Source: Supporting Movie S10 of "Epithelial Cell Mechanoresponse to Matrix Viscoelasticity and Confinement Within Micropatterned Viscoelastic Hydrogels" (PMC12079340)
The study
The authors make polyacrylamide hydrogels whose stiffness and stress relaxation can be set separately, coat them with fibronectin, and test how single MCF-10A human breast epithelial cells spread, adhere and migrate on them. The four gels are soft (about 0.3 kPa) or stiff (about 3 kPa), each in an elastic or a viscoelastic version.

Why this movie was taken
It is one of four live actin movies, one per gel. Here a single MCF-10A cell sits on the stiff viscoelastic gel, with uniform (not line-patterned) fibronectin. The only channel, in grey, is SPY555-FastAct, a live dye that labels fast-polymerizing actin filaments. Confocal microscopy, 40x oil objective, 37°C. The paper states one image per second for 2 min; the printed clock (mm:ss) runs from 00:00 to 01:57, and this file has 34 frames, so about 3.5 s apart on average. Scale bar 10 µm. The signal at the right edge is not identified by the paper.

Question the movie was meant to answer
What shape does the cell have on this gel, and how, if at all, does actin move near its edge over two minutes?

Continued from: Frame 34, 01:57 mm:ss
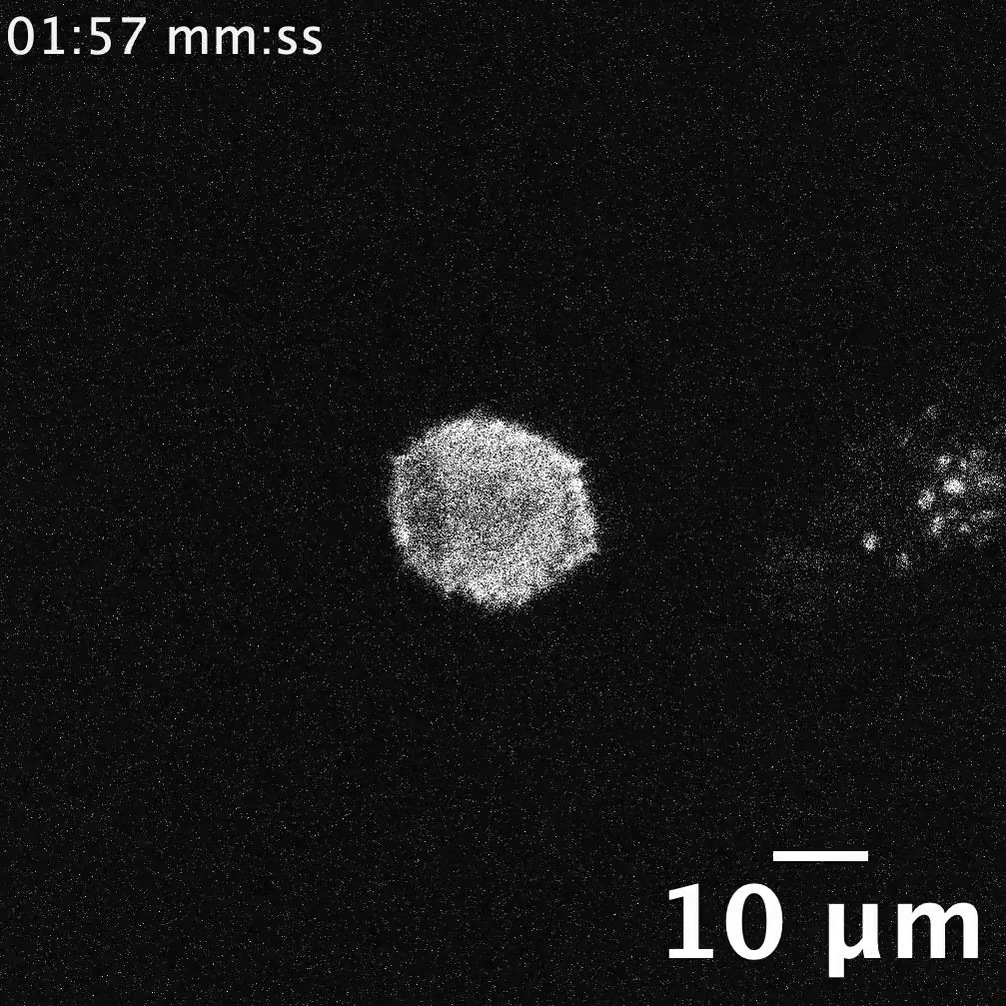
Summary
In adherent cells generally, actin polymerization pushes the edge outward, myosin pulls the network rearward, and integrin clutches pass the load to fibronectin. A viscoelastic gel can relax while it is loaded. Here the MCF-10A cell stays compact and angular, about 21 µm across, from 00:00 to 01:57, with no broad lamellipodium or resolved stress fibres.

The margin facing the neighbouring puncta is held in place. Its straight FastAct-rich band shifts by no more than about 0.1 µm, although the tip of the corner farther from the lowest bulge draws in by about 0.2 µm around 01:00. The opposite flank creeps outward at a nearly constant rate, detectable by 00:35 and reaching about 0.6 µm by 01:57, with nearly 0.8 µm at its fastest point. The top advances by about 0.25 µm and puts out a small nub from 01:45. The neighbouring puncta move by only about 0.1 µm and the opposite margin is fixed, so stage drift does not explain the creep. A focus change alone would probably have moved the whole outline. The cell is therefore probably protruding slowly on one side while held on the other, although flattening could contribute.

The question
The movie answers this partly. Shape is clear: the cell is compact, poorly spread and slightly angular throughout, with FastAct stronger along parts of the margin. Another MCF-10A cell on the same kind of gel, with talin labelled in this study, is also small, slightly angular and nearly unchanged in outline over 30 min. The study's actin-labelled cell on the stiff elastic gel is widely spread, with a broad lamella and filopodia. These are single cells.

Actin at the moving flank goes outward with the edge at 0.3–0.4 µm/min, while the band opposite stays nearly fixed. No FastAct feature can be followed inward. Lasting structures behind the band drift by less than about 0.1 µm/min, whereas actin-rich streaks do move inward in the study's soft viscoelastic movie at a similar frame rate. In spreading cells elsewhere, flow ranges from 0.5 to 7 µm/min in the lamellipodium and 0.05 to 2.5 µm/min in the lamellum (PMC2535565), so slow flow, or flow of a fine, rapidly replaced network, could still escape notice here. One cell on one gel cannot show whether stiffness or stress relaxation causes this behaviour. In other epithelial tumour cells the effect of gel viscosity depends on the cell type: DU145 cells spread on 5 kPa elastic gels but stay small and round on viscoelastic ones of equal stiffness (PMC7892690).

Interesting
First, one flank creeps outward while the opposite margin holds. This could be early polarization or slow asymmetric spreading. I am confident of the displacement but unsure of the cause. Longer imaging with a membrane marker and z-stacks would separate protrusion from flattening, and Arp2/3 inhibition would test whether branched actin drives it.

Second, the straight actin band persists between two corners, and a second marginal strand, set off by an actin-poor slit, runs from one of them toward the lowest bulge. These could be contractile cortical bundles strung between adhesions. The other cell's talin is concentrated in spots around its margin, which makes marginal adhesions plausible here. The geometry is clear, but the mechanics are a guess. Imaging paxillin and myosin, cutting the band with a laser and tracking beads in the gel would test anchorage, tension and matrix creep.

Third, the actin-poor region inside the advancing flank persists and widens slightly, because the rim moves outward while the region's inner border barely shifts. It could hold organelles or be a part of the cell that thins as the flank spreads. I am fairly sure of the widening, but not of the region's identity. Nuclear, membrane and organelle dyes with z-stacks would identify it.

